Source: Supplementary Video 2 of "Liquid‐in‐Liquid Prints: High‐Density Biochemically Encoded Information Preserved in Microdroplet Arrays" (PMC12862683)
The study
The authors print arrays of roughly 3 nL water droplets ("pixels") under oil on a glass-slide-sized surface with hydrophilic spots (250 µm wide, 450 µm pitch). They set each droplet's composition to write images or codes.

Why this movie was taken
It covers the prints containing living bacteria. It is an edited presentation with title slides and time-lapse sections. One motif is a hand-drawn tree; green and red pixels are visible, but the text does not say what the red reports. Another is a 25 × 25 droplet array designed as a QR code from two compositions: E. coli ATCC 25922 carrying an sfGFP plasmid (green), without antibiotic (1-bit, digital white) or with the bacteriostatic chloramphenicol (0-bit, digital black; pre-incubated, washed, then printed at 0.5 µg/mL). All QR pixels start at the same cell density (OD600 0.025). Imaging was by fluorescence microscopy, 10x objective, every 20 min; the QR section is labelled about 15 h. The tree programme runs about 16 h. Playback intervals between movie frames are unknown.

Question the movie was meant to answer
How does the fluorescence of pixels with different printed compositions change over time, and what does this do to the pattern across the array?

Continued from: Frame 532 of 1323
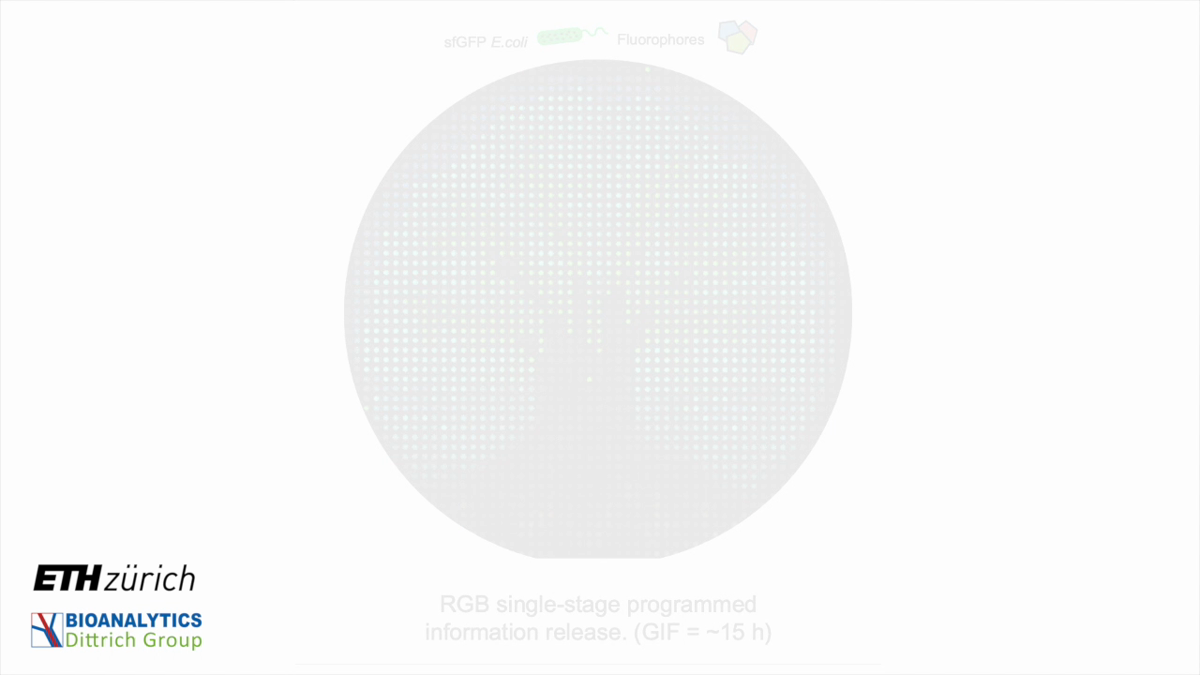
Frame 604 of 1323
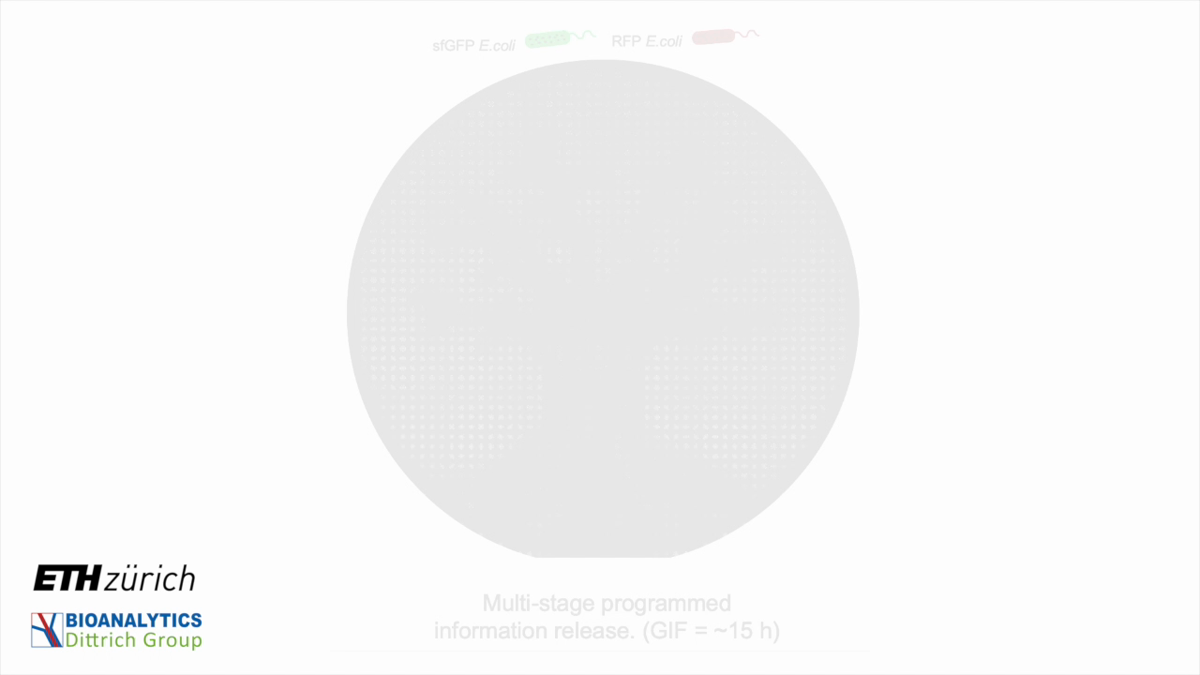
A new tree print now holds two living populations: the legend names sfGFP E. coli and RFP E. coli, and the caption promises a "multi-stage" release over about 15 h. This tree appears to be the one from the title, so its fruits are probably cultures making RFP, and my suggestion that they might simply hold dye now looks wrong.

Neither reporter is detectable yet. Only neutral droplets beside the trunk and in the gaps of the future crown show, while trunk, branches and canopy stay dark. Because that neutral signal precedes any visible growth, it probably comes from a printed dye, though the legend lists none. The slide is still fading in, so weak reporter signal could be missed.

Separate stages would need cultures with different delays, perhaps from different starting densities, an inhibitor or slower RFP maturation. In other work, sfGFP matures within minutes, whereas many RFPs take longer.

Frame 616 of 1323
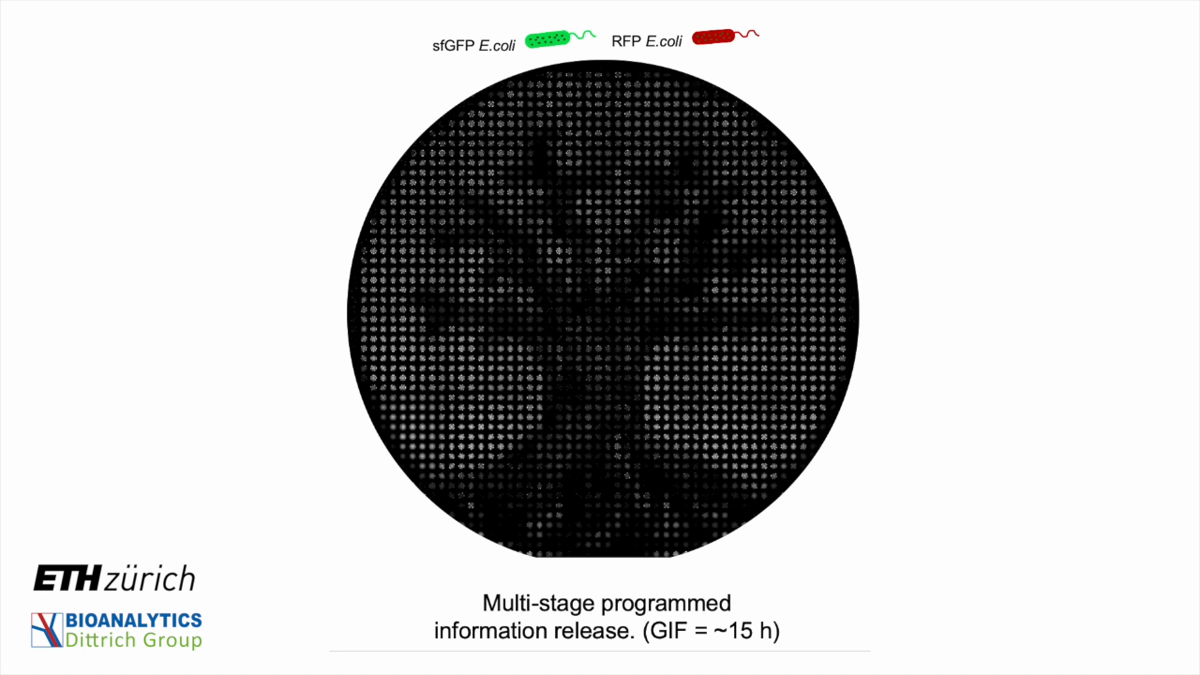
The sfGFP and RFP cultures are still silent, so this print starts as a nearly reporter-free picture drawn by the neutral signal alone. Now that the slide has faded in fully, neither reporter stands out in any droplet. Living cells are probably already present but too few to detect, or they have not yet accumulated mature protein. The brightening of the neutral droplets comes from the fade, not from growth.

My last note placed the neutral signal too narrowly, since it also fills the outer sky and appears weakly in the trunk and ground. It is strongest beside the lower trunk and weaker toward the top, leaving a bare, dark tree. Such grading before any visible growth suits printed dye concentrations, though the signal's source remains unidentified.

With leaves and fruits both still hidden, this is a useful baseline: later sfGFP or RFP signal can be attributed to the cultures, and their order of appearance will test the "multi-stage" claim.

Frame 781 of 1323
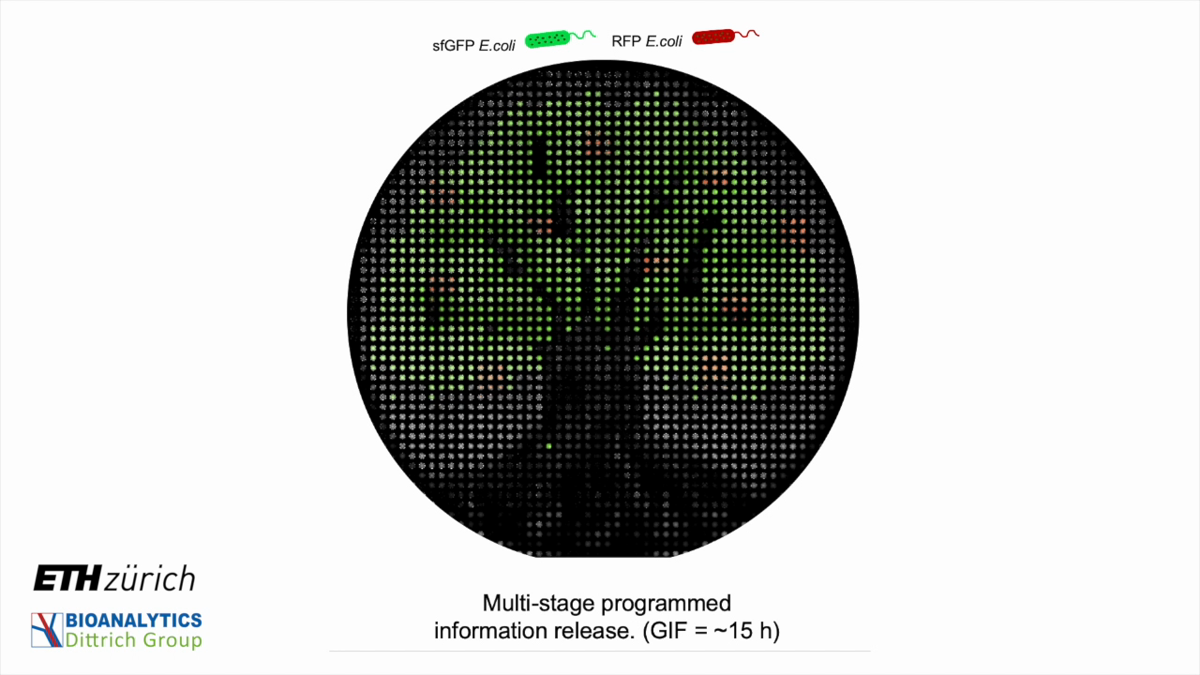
The multi-stage claim now has direct support: the sfGFP E. coli emerge first as leaves, and the RFP E. coli follow as fruits. No reporter shows in the first few time-lapse images; then crown droplets brighten in sfGFP almost together. The future fruits mostly stay as gaps among them until the separate clusters turn on in RFP, about four images after the first leaf signal and still weaker than the leaves. This confirms the fruits as timed RFP cultures and suggests most were printed with few or no sfGFP cells, although one droplet at a fruit's edge lights in sfGFP first and then gains RFP, so some probably hold both.

The frames do not reveal what sets the fruits' delay. Slow RFP maturation, fewer starting cells, slower growth or an inhibitor would all postpone the signal. Timing also varies among the sfGFP cultures: droplets on the crown's rim lag slightly behind the interior, yet reach similar brightness, and an isolated droplet low in the trunk lights up after the leaves but before the fruits. Fewer founder cells could explain both, because an inoculum shifts when a culture becomes visible more than how bright it ends.

The trunk, main branches and outer sky otherwise keep their starting signals, so growth appears confined to seeded droplets.

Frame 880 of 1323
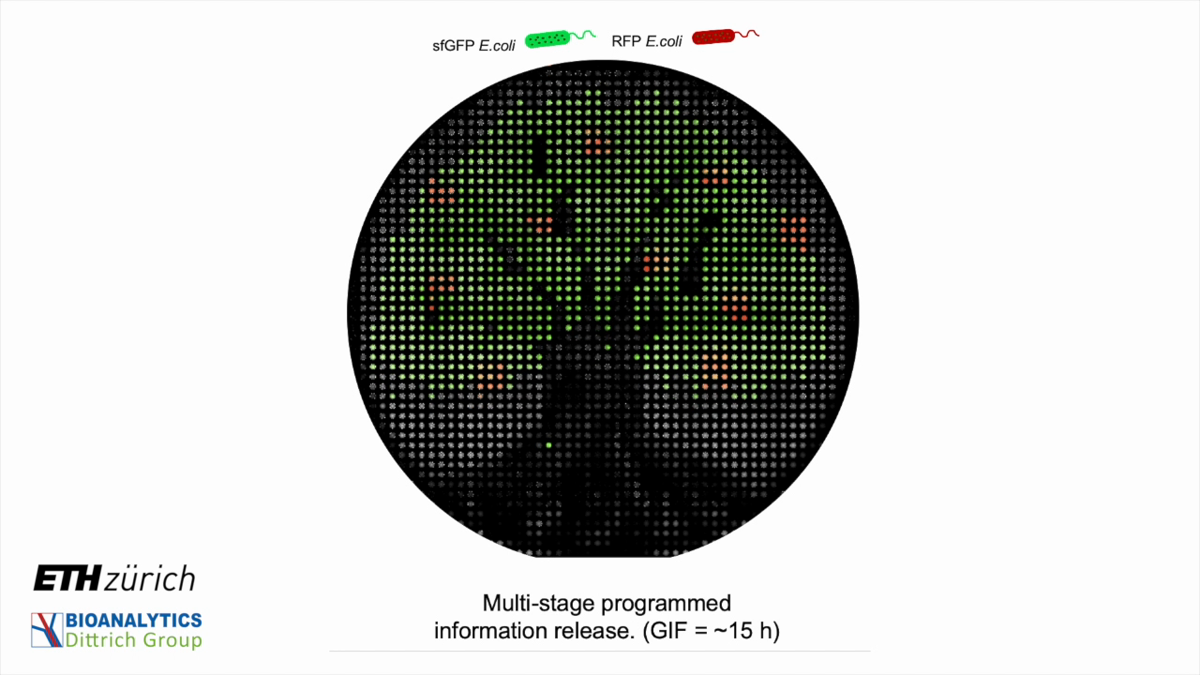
The RFP E. coli are catching up while the sfGFP E. coli have nearly levelled off. Every fruit strengthens through most of this interval, its weaker droplets filling in, and then gains more slowly toward the end, whereas the leaves barely change. Because each droplet is a closed culture, the fruits can keep developing on their own nutrients after the leaf cultures have probably run low.

The fruits' rise closely repeats the earlier rise of the leaves, displaced by about four time-lapse images. Slow chromophore maturation alone would tend to stretch the rise as well as delay it, so a later or smaller start to the RFP cultures looks somewhat more likely. Fluorescence alone cannot separate growth from protein already made and still maturing.

Unevenness within fruits now has a simpler explanation than the unequal reporter levels I suggested earlier. Droplets overlying a dark branch look like nearly pure RFP, while those in the strongly neutral lower sky look paler, mostly as if the same RFP signal adds to the background, though a few may also contain sfGFP.

No leaf turns into fruit, and the trunk's lone sfGFP culture still has unlit neighbours, so the two populations remain confined.

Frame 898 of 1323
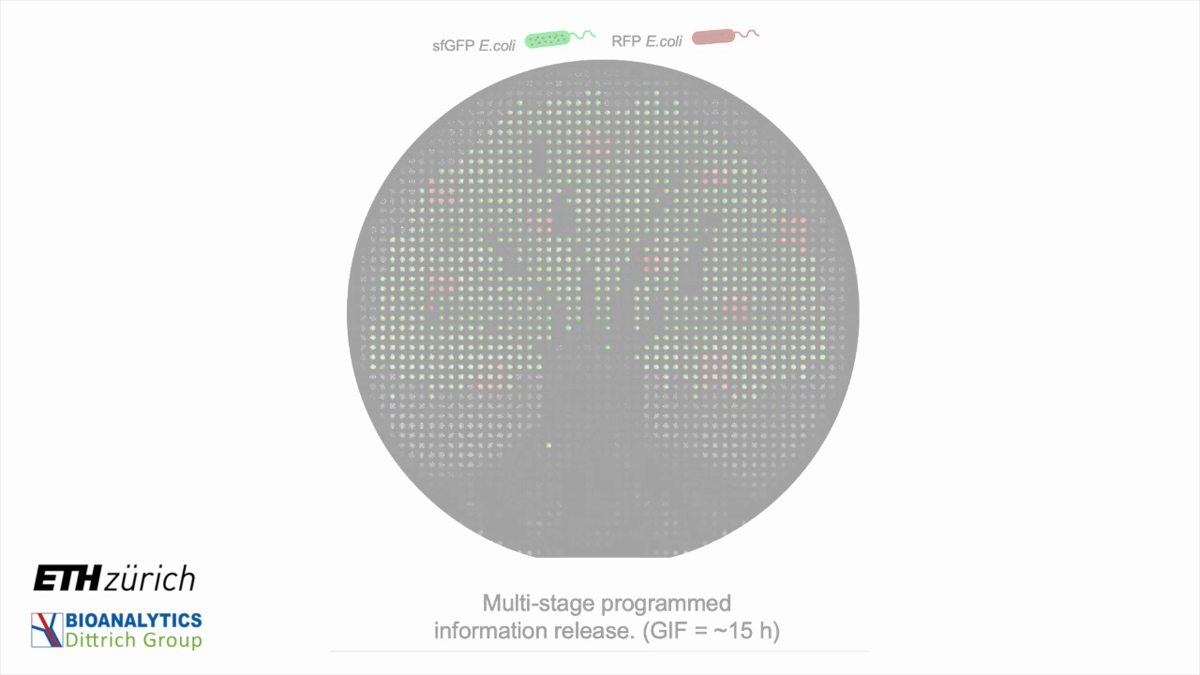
The sfGFP and RFP E. coli show no measurable change here: the section is fading out, and leaves, fruits, neutral droplets and caption pale together, so this is neither reporter loss nor cell death. The fruits seem to wash out before the leaves only because their RFP signal had less contrast to begin with.

The endpoint keeps every population in its place: leaves in sfGFP, fruits in RFP, and the trunk's lone sfGFP culture still beside unlit neighbours. The section ends while the fruits were still creeping upward, so it cannot show whether RFP had truly reached its maximum.

The neutral signal also held within about 2% from the first image to this endpoint, while the cultures rose from nothing. That steadiness supports a stable printed dye rather than anything made by the cells. Many neutral droplets look lobed, but the lobes repeat regularly across the array and change shape between images, so they probably come from image resizing and say nothing about how the dye is held.

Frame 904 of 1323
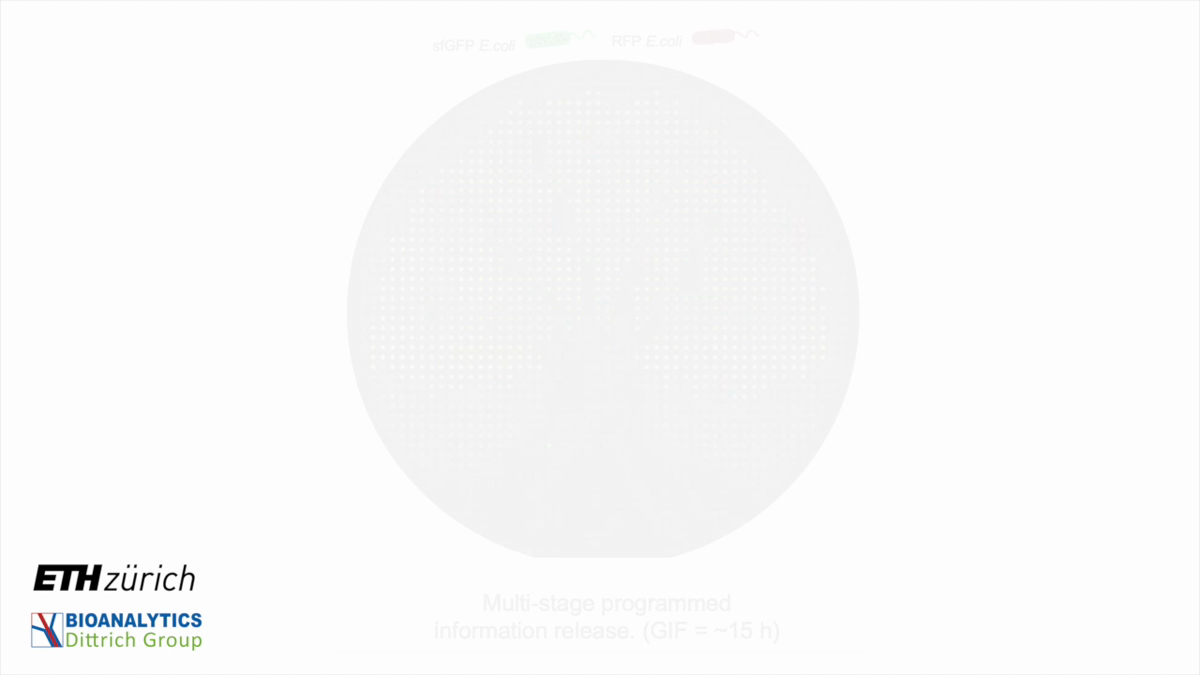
The sfGFP and RFP E. coli show no measurable change: the multi-stage tree's endpoint picture has almost faded out, with its caption, so neither the leaves nor the fruits are losing reporter or dying. The brightest leaf cultures remain faintly traceable longest and the reporters can hardly be told apart, which reflects the fade rather than any convergence between populations.

One correction from the last clear view: the culture low in the trunk is not quite alone, because another isolated sfGFP droplet sits at the top of the trunk, just below the crown. It may be a stray or a deliberately printed pixel.

This tree's evidence ends with two populations that became visible at different times and stayed in their own droplets. Because leaves and fruits differ in reporter, and perhaps also in inoculum or medium, their delay cannot be assigned to one cause. The QR design, with one strain at one starting density, isolates chloramphenicol's effect better.

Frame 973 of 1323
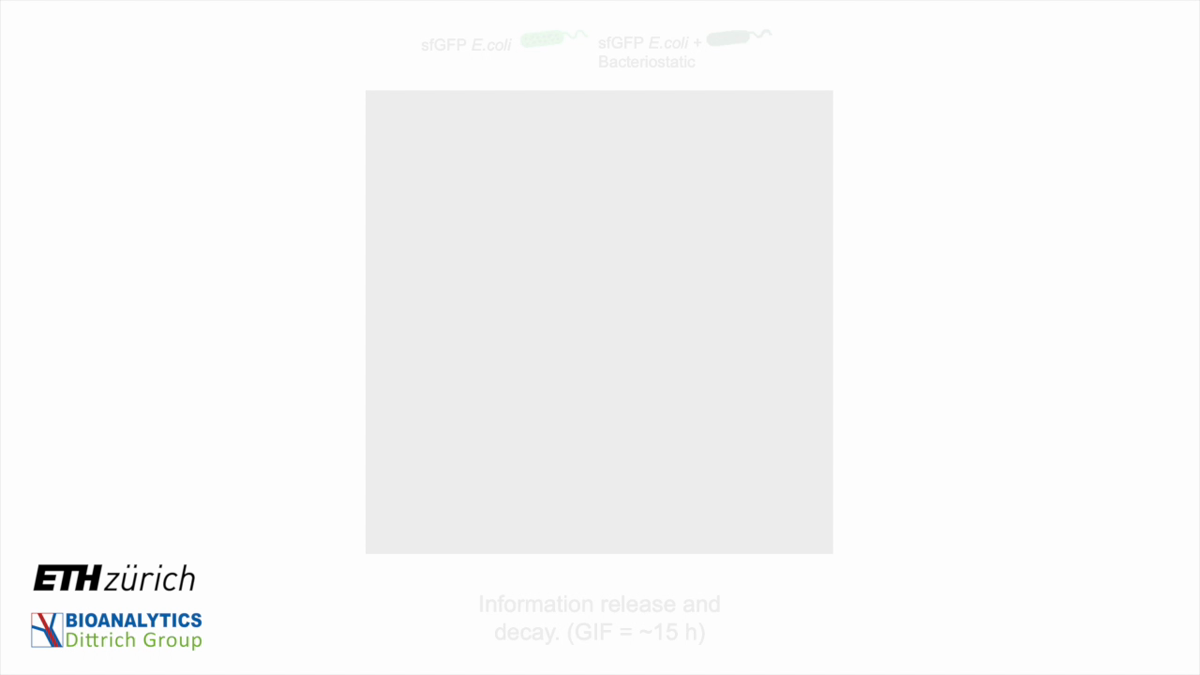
The QR array now begins, with one sfGFP E. coli strain in two conditions: untreated or, in the legend's words, "+ Bacteriostatic". No droplet stands out from its uniform field, so no code is readable. Unlike the trees, no pre-existing neutral pattern shows either, although the slide is still fading in and could hide weak signal. At OD600 0.025, a 3 nL droplet should hold roughly 60 cells, probably too few to detect until they have doubled several times.

The caption promises "release and decay" over about 15 h, adding a second half to my opening prediction. Release should come as untreated cells grow and make sfGFP. Decay probably means lost contrast rather than lost protein: chloramphenicol binds ribosomes reversibly, and 0.5 µg/mL is below typical inhibitory concentrations for E. coli, so treated cells may recover and catch up. If the bright droplets dimmed instead, bleaching or cell loss would be likelier.

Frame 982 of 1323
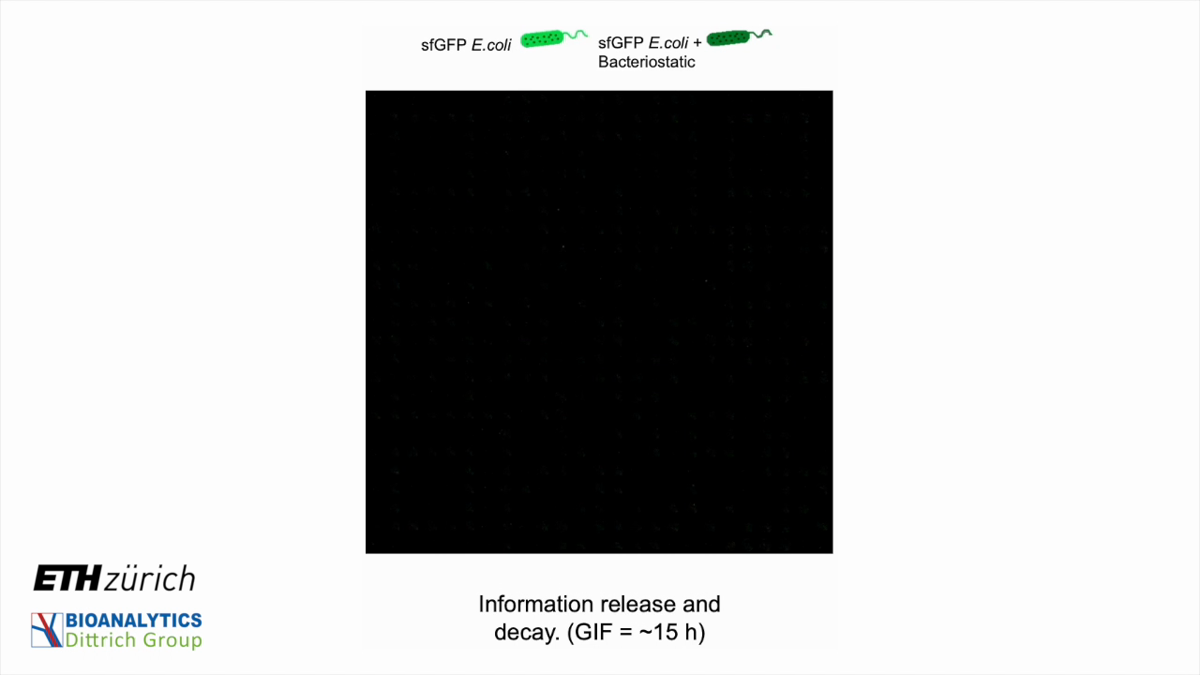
The untreated E. coli may already be just distinguishable from the chloramphenicol-treated cells, before any growth can be followed here. Once the slide clears, very weak specks mark only some droplet positions, and near three corners they fall into incomplete square outlines where a QR code's finder marks have their light rings, that is, the drug-free 1-bits.

With equal starting densities, this head start probably reflects more sfGFP per untreated cell, because pre-incubation with chloramphenicol would have limited reporter synthesis before printing. A few early divisions could add to it, as the time since printing is unknown. Light scattered at droplet edges may contribute, but would not by itself be expected to pick out the code. The few brighter points could be cell clumps or debris.

This corrects my last note: the array looked uniform because of the fade, and the small founder populations may be faintly detectable after all.

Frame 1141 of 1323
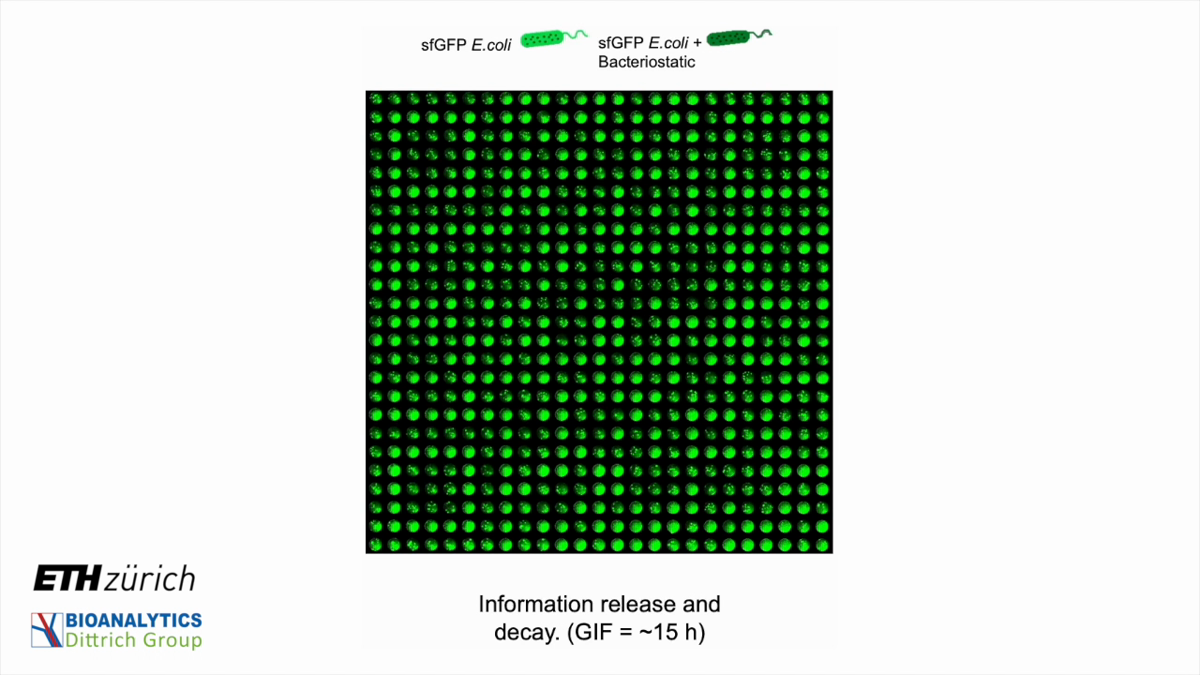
The untreated E. coli have written the code, and the chloramphenicol-treated cells are now weakening it. Untreated droplets brighten first, turning the faint squares near three corners into clear QR finder marks; their patchy sfGFP signal fills in as the cells multiply and is near its plateau before the last third of the interval. Treated droplets stay almost dark at first, then each gains a few bright specks, which strengthen steadily and then faster, until the treated droplets average about two-thirds of the untreated signal.

This supports decay by catch-up: the 1-bits do not dim; the 0-bits rise. The treated cells are not only late but also slower, because their lag behind the untreated cultures at matched brightness roughly doubles as the signal grows. That fits a sub-inhibitory dose that leaves enough ribosomes free for slow growth and reporter synthesis. The specks hold their positions from image to image, so they are probably settled microcolonies or clumps rather than swimming cells. They are far fewer than the roughly 60 founders expected, so only some cells may have recovered early.

Treated droplets remain grainier and mostly dimmer, so nearly every bit of the code can still be read. Droplets with many untreated neighbours do not rise sooner, so each treated culture appears to recover on its own.

